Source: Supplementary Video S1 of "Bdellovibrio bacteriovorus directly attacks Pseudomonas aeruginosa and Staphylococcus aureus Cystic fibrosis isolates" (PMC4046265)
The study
The authors put the predatory bacterium Bdellovibrio bacteriovorus, strain HD100, together with Pseudomonas aeruginosa or Staphylococcus aureus isolated from cystic fibrosis patients, in broth culture and in biofilms. This predator is known for preying on Gram-negative bacteria; S. aureus is Gram-positive.

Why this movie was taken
To watch single predator and S. aureus cells directly, in a hanging drop, by bright-field light microscopy (100X). It is one field with no fluorescent marker; colours are those of the bright-field image. The two round blue objects near the top are S. aureus cells: bright blue on the left, dark blue on the right. The paper gives S. aureus as spheres about 1.0 µm across and B. bacteriovorus as rods about 1.2 by 0.4 µm. The paper counts 25 frames per second, so 322 frames would be about 13 s. No clock or scale bar is visible in the frames supplied.

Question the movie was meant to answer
How, if at all, does B. bacteriovorus behave towards S. aureus cells?

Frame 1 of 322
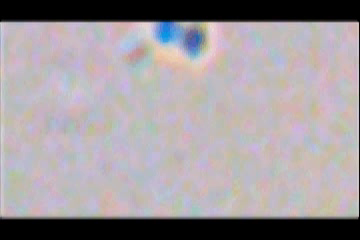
The system pairs a small hunter with a prey that should not suit it. B. bacteriovorus is known to swim on a single sheathed polar flagellum, collide with Gram-negative cells, and attach by the opposite pole with the help of type IV pili. It then crosses the outer membrane, seals itself into the periplasm, and digests its host from within. S. aureus has no outer membrane and no comparable periplasm, only a thick peptidoglycan wall carrying teichoic acids, so the usual way in is missing. The experiment therefore asks whether the predator ignores these cells, touches and leaves, or attaches and perhaps feeds from outside.

At the start, two S. aureus cocci lie side by side, as expected of non-motile cells that often stay together after division, and both still have compact, refractile bodies with no obvious sign of lysis. Just beside one of them sits a fainter, elongated body, slightly shorter than a coccus is wide and much thinner. It is probably a B. bacteriovorus cell, although blur and debris leave that open. A pale gap seems to separate it from the coccus, so it is close but not clearly attached. One frame cannot show whether it is swimming, drifting or tethered.

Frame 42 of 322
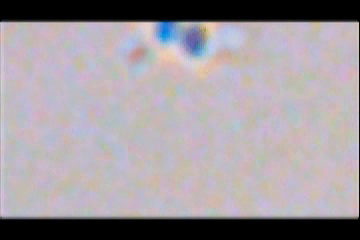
A probable B. bacteriovorus sweeps past this pair and comes back, so at least one predator comes right up to a Gram-positive cell. A faint streak beside the outer coccus is followed by a long, curved body farther out, which turns and covers more than three coccus widths back to that coccus in just under half a second, farther than Brownian motion would usually carry a cell this size. A second, shorter body crosses almost the whole field the opposite way, roughly eleven coccus widths in 0.4 seconds, or close to 30 µm/s if playback is true to life. Opposite headings argue against bulk flow and fit flagellar swimming. The curved form is crisp and over two coccus widths long, so it may be the cell's real length rather than motion smear.

The newcomer then stays against the coccus for roughly the last 0.7 seconds, while the other body leaves view. This could be early, reversible contact, with pili or cell-surface adhesion as candidate mechanisms, but a brief stall at a surface would look the same. The first neighbour also holds its position, making tethering or surface adhesion more likely than free swimming. Both cocci remain compact, with no sign of entry or lysis.

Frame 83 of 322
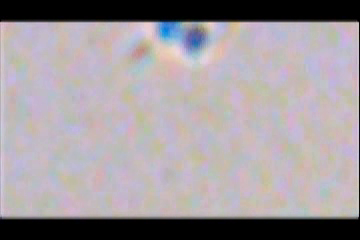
The predator's contact with the outer S. aureus coccus is restless rather than locked, but nothing shows a clear break. The probable B. bacteriovorus beside it first stretches into a longer, curved shape pointing away from the coccus. For about a quarter-second it then leaves that side while the coccus looks larger and drawn out at its lower edge, as if the body lies over it, and a similar body is soon back in almost the same place. By the end it has swung toward the near edge of the field, leaving a pale streak along the coccus's outer flank.

Two explanations fit. A cell held by one pole, with its flagellum still turning, could swing around the coccus, across it and out of view; the repeated return to one spot favours this. Alternatively, one or more swimmers may be making short, reversible visits, and with so few distinct views I cannot confirm that it is the same cell.

The neighbour of the other coccus keeps its place relative to the cocci, so it still looks tethered or stuck. Both cocci stay compact, with no visible entry or lysis; about 1.6 seconds would be too short to judge killing.

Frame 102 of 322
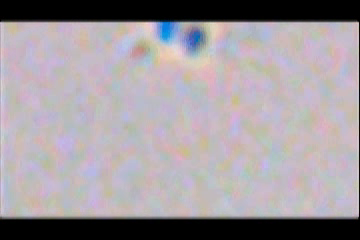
A predator probably still lies at the outer S. aureus coccus, although it is very hard to see. For about three quarters of a second no distinct cell sits beside it, and the streak along its outer flank fades without quite reaching the bare look that flank had before the first visitor came. In the last few frames a faint smudge projects outward from the coccus. The field ends just beyond the cocci, so a cell pointing that way, or tilted out of focus, would be mostly hidden. A departure followed by another arrival is not excluded, and the signal is too weak to choose between one swinging cell and separate visits.

The neighbour of the other coccus has held its place for about four seconds. A free cell this small would probably drift a micron or more by diffusion in that time, so it is likely held. The cocci are just as still, so all three may be stuck to the coverslip, and closeness alone does not show that the predator binds S. aureus. It does not visibly swing either, giving no sign of a working flagellum. Neither coccus shows entry or lysis.

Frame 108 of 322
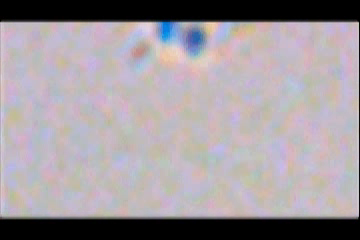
The probable predator becomes easier to see beside the outer S. aureus coccus. A faint, streak-like body lies against that coccus's far side, weak at first, nearly lost, then clearer at the end and slightly further round its edge, pointing toward the nearby limit of the field. A B. bacteriovorus held there and swinging back through focus would look like this, and so would a new arrival. Its clearing in almost the same place keeps the swinging-cell idea open.

The inner coccus's neighbour stays in place but looks longer and more clearly rod-like, with pale fringes along both sides. It may have tilted flatter into the focal plane, as a cell held at one point could do by Brownian rocking or weak flagellar torque; a small focus shift could mimic this. Attachment to the coccus remains unproven. Neither coccus shows visible lysis within this quarter-second.

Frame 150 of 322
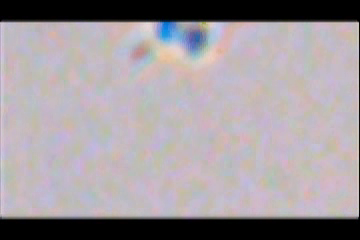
The system is mostly holding still, with a probable predator on each side of the S. aureus pair. Beside the outer coccus the faint streak persists through all of these 1.7 seconds, lying obliquely along its outer flank and running toward the edge of the field. That flank looked bare before the first visitor came, so the streak is more likely a B. bacteriovorus held there, largely out of view or focus, than the coccus's own pale halo. It shows no wide swing here. No clear swimmer crosses the open medium.

The inner coccus's rod-like neighbour keeps its place and heading, with its long axis pointing roughly toward that coccus. B. bacteriovorus is known to attach to Gram-negative prey by one pole, so this orientation would suit polar contact, but sticking to the coverslip fits equally well. Its apparent length rises and falls slightly without a trend, so the flattening I inferred in my last note was probably no more than flicker or focus. Both cocci stay compact and in place, with no visible entry or lysis after about six seconds, still far too short to rule out slower damage.

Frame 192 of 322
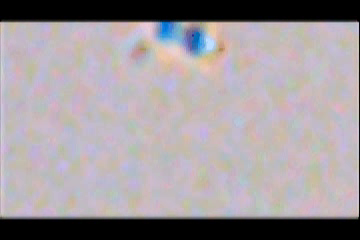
The probable predator at the outer S. aureus coccus starts to swing, and this is its clearest contact since the early visits. For over a second the oblique streak stays on that coccus's outer flank. A bright body then lies over the flank, a pale, elongated body projects from the lower edge into the medium, and about a fifth of a second later a bright body with a small dark tip is back against the flank. The streak is gone from the flank while the body points down from the lower edge, which suggests that streak and body are one B. bacteriovorus.

The shift partway round the coccus and back suits a cell held near one pole and swung by its flagellum, probably tilting out of focus and so looking bright. A swimmer colliding, leaving and returning, or two different cells, would fit less simply.

The inner coccus's neighbour stays put, although it says little about local flow if it is stuck. The outer coccus looks narrower as the body overlaps its edge, probably an optical effect rather than damage; neither entry nor lysis is visible.

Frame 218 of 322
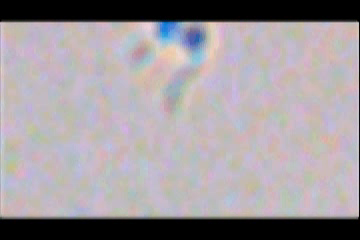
The probable predator at the outer S. aureus coccus keeps contact while changing position, good evidence that B. bacteriovorus can stay with a Gram-positive cell for more than a glancing collision. It rests as a bright, compact body on the coccus's outer flank for about half a second. Within roughly the next half second it moves round to the lower edge, then extends into the medium as a curved body, its near end still joined to the coccus by a pale stretch.

The continuous sequence favours one cell held near a pole, tilting from nearly end-on to flatter in the focal plane, probably driven by its flagellum. A swimmer skirting the surface and now departing would look the same. The body spans about two coccus widths, long for a typical 1.2 µm rod. Much the same length and curve were seen in the swimmer that arrived in the first second, so this may be the same long cell; motion blur need not be invoked.

The coccus looks round again, supporting an optical cause for its earlier narrowing. The inner neighbour stays put; neither entry nor lysis is visible.

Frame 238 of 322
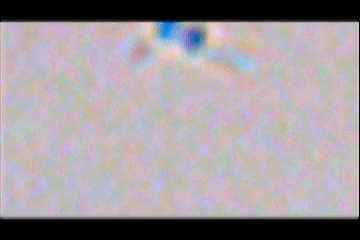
The predator behaves like a cell tethered by one pole to the outer S. aureus coccus. For about half a second, the probable B. bacteriovorus wavers while its near end stays at the coccus's lower edge. Within about a quarter-second its free end then swings through roughly 100°, first straight away from that edge and then outward from the pair. The intermediate position shows a sweep rather than one cell leaving and another arriving. A departing swimmer, which I left open last time, should have moved off, so that reading is now weaker.

The known arrangement, with the flagellum opposite the attachment pole, would let a beating flagellum swing the body this way. The near end also shifts about half a coccus width round the coccus during the swing, so the hold may be loose, or this could be rapid release and re-contact.

The body kept its long, curved form for half a second, so the length probably belongs to the cell, perhaps an unusually long one; defocus might add a little. Neither coccus moves or shows entry or lysis, and the inner neighbour does not swing with it, though it may be stuck and so a poor guide to flow.

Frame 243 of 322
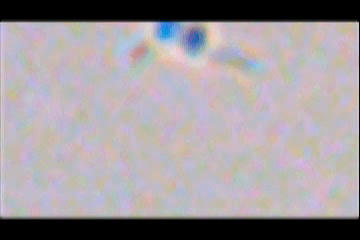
The probable B. bacteriovorus stays beside the outer S. aureus coccus, now wobbling about its near end rather than sweeping round. Over about 0.2 seconds its free end dips and brightens as the body curves, then lifts and reaches slightly farther outward as the body thins and straightens, while the near end hardly shifts. This small swing after the large one fits a cell loosely held near one pole and pushed by its flagellum, though Brownian rocking could do as much.

B. bacteriovorus is known to be comma-shaped, so the change from curved to straight may be a curved cell rolling about its long axis; tilt through focus would look similar. The movie repeats images here, giving only three distinct views, so faster beating or a brief release would be missed. A pale band lies between the near end and the coccus, but the same halo rings the coccus where nothing touches it, so the band neither shows nor excludes contact. The cocci and the inner neighbour stay in place, with no visible entry or lysis.

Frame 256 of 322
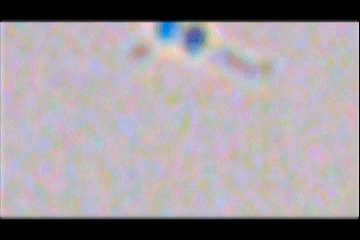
The probable B. bacteriovorus keeps its station at the outer S. aureus coccus for another half second, now as a darker, better-defined curved body. It first thins, then its middle darkens and its far end dips slightly, and finally the tip hooks upward and reaches a little farther out. The near end barely shifts, so a loose hold near one pole, with the free end wobbling, still fits. The coccus's halo hides the contact point, however, and a swimmer stalled nearby is not excluded.

The body now spans about two and a half coccus widths and is clearly bent. A typical rod should be about half that length, so this may be an unusually long predator or two cells end to end; the sheathed flagellum is probably too thin to account for it.

The inner coccus's neighbour shortens to a compact spot, as if tilting toward end-on. Because both bodies change together, a small focus shift may contribute. Neither coccus shows entry or lysis.

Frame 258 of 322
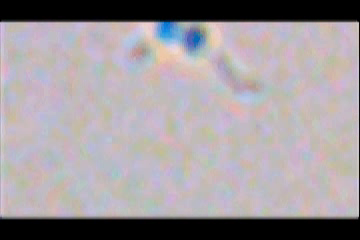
The probable B. bacteriovorus at the outer S. aureus coccus has swung again, its far end dropping through roughly 20° while its near end hardly shifts. That fits a cell pivoting near one pole. With only one new view in about 0.08 seconds, Brownian rocking of so long a body would probably give a smaller turn, so flagellar torque is favoured, if the frame timing is real. The inner neighbour and both cocci do not move with it, which rules out a shift of the whole preparation, but not flow if they are stuck.

The body's length along its curve stays about two and a half coccus widths, but it is now sharply bent roughly two-thirds of the way out. Stiff rotation alone would not sharpen the bend. Two cells joined end to end and hinging would, as would a long, curved cell rolling about its axis.

The near end meets the coccus's pale halo as before, so attachment is neither shown nor excluded. Neither coccus shows entry or lysis.

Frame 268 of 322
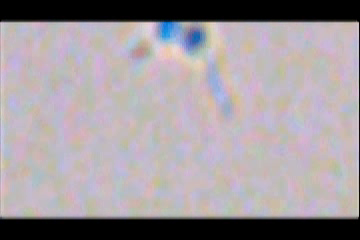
The probable B. bacteriovorus keeps swinging in the direction of its last turn, through about another 30° in 0.4 seconds, and it straightens as it goes. Most of the turn comes in one quick step early on, then slows. A steadily rotating, tethered cell should turn more evenly, so bursts of flagellar torque, or Brownian rocking after a push, fit better.

The near end also slides a short way round the outer S. aureus coccus, yet the body still points back toward it. This suits a loose pivot on or very near the coccus, perhaps a pole hidden in the pale fringe, but a swimmer skirting the surface would also fit.

The length stays near two and a half coccus widths while the sharp bend disappears. That fits a bent cell rolling or two joined cells hinging open; no dividing line is visible. The paler body suggests a focus change. The inner neighbour flickers in shape but holds its place, and neither coccus shows entry or lysis.

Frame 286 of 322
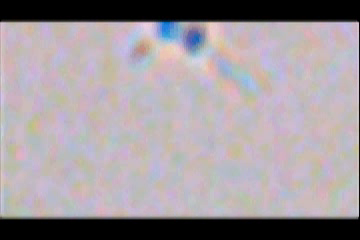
The probable B. bacteriovorus reverses its swing, which weakens steady rotation in one direction and fits back-and-forth rocking about a loose hold; a cell sweeping a cone, seen from the side, could look the same. For about a quarter-second it stays straight. Over the next half second it turns back outward through roughly 30°, with its near end still beside the outer S. aureus coccus and slipping only slightly round it.

The near half turns first while the far half trails, so the body bends and then straightens. A rigid rod driven by a flagellum at its free pole should not do this, so my simple "flagellar push" picture looks incomplete. Two joined cells hinging, with drag delaying the outer one, would fit, as would a curved cell rolling while it turns.

The halo round the coccus still hides the point of contact, so attachment is unproven, although the repeated pivoting near one spot favours it. The cocci and the inner neighbour hold their places, with no visible entry or lysis.

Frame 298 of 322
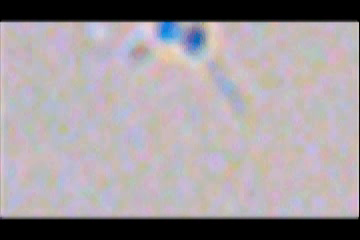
The probable B. bacteriovorus keeps rocking beside the outer S. aureus coccus, reversing its last swing by about 20° over half a second while its near end barely shifts. Most of the turn comes in one step midway, with a smaller step at the end. A third change of direction about nearly the same spot supports a loose pivot over one-way rotation. For a body this long, Brownian motion alone could produce a turn of this size, so this swing adds no evidence for flagellar torque.

The body stays nearly straight at about two and a half coccus widths, so it gives little new support for two hinging cells. The contact point is still hidden in the coccus's halo, leaving attachment unproven.

A faint, pale body appears beyond the inner coccus's neighbour, possibly another predator entering the focal region. It shifts only slightly between two views, so active swimming cannot be inferred. The cocci and neighbour stay put, with no visible entry or lysis.

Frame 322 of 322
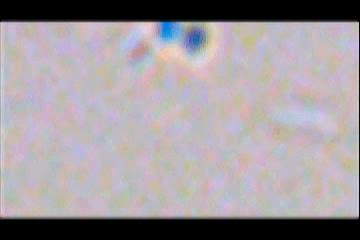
The probable B. bacteriovorus lets go of the outer S. aureus coccus, so whatever held it there was reversible. For about 0.6 seconds its near end stays put while the body swings outward by roughly 15° and turns paler, probably tilting out of focus. It then leaves abruptly, travelling about three coccus widths in a third of a second, close to 10 µm/s and much farther than diffusion should carry it, and turns another 30° or so on the way. That favours active swimming, although a passing current is not excluded, since the cells that hold still may be stuck.

The end that pointed away appears to lead. B. bacteriovorus is known to swim with its flagellum behind and attach by the other pole, so this challenges the typical polar hold I assumed, unless it reversed or turned unseen. Two lobes appear briefly before departure, keeping joined cells possible.

Both cocci stay compact, with no visible entry or lysis. In other work B. bacteriovorus collides with Gram-positive Bacillus subtilis, stays attached for 1–5 minutes and then detaches (PMC9025206), so a temporary hold without invasion has precedent. The movie supports lingering, reversible association; 13 seconds cannot test killing or feeding.

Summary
B. bacteriovorus is known to hunt by swimming into Gram-negative cells, attaching by one pole and entering the periplasm. S. aureus lacks an outer membrane, so that entry route is missing. Here, probable predators still approach and linger. In the first second a long swimmer passes the pair, loops and returns to the outer coccus, while a second body crosses the field the other way. From then until about 12.5 s that coccus almost always has a body beside, over or projecting from it: restless at 1–3 s, very faint at 3.3–4.3 s, an oblique streak running toward the edge of the field at 4.3–7.2 s, then swinging across the flank and lower edge at 7.2–8.7 s. From about 9 to 12.5 s the long, curved body, probably the same cell, rocks and bends while its near end hardly moves, as a loose hold near one pole would allow. It then leaves abruptly and lies about three coccus widths away at 12.9 s. A second probable predator beside the inner coccus holds its place throughout, possibly stuck to the coverslip. Neither coccus shows visible entry or lysis.

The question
The movie answers partly. A probable B. bacteriovorus swims to S. aureus and stays, with one near-continuous sequence of up to about 11.5 seconds (frames 25–312), then leaves (frame 322). Its near end keeps almost one position while the rest swings (frames 238–312). The association is therefore reversible, at least in this case. One cell throughout is likely but not certain, because it is very faint around frames 94–107 and partly outside the field. True attachment remains unproven: the coccus's own pale halo hides the contact point, and no marker confirms the rod's identity. Neither coccus changes lastingly between frames 1 and 322, but 13 seconds of bright-field imaging cannot test killing, feeding or slow damage from outside. With no control surface, it also cannot show a preference for S. aureus. Elsewhere the predator stays 1–5 minutes on Gram-positive Bacillus subtilis and then detaches (PMC9025206).

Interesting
First, the lingering body spans about two and a half coccus widths, twice a typical predator, and bends sharply at frame 258. The swimmer of frame 8 and the departing body of frame 322 look similarly long, and a rod of about two coccus widths lingers and pivots beside another pair of cocci in the paper's second movie, so the length is probably real and not smear. It could be an unusually long cell or two joined cells. Confidence is moderate for the length, low for its cause. Membrane dye and electron microscopy could distinguish these.

Second, the body pivots back and forth, then departs with its outward end apparently leading. If the flagellum were on that end, as in typical attachment, the cell would have to reverse or turn unseen. The rocking is clear; its cause is uncertain. High-speed imaging with a labelled sheath, plus non-motile and pilus mutants, would separate flagellar torque, Brownian motion and pilus-based holding.

Third, the inner coccus's neighbour stays put for 13 s, while the other body swings and finally leaves. It may be attached to S. aureus or to glass; I cannot say which. Cocci moved with optical tweezers would show whether it follows, and inert beads would test nonspecific sticking.

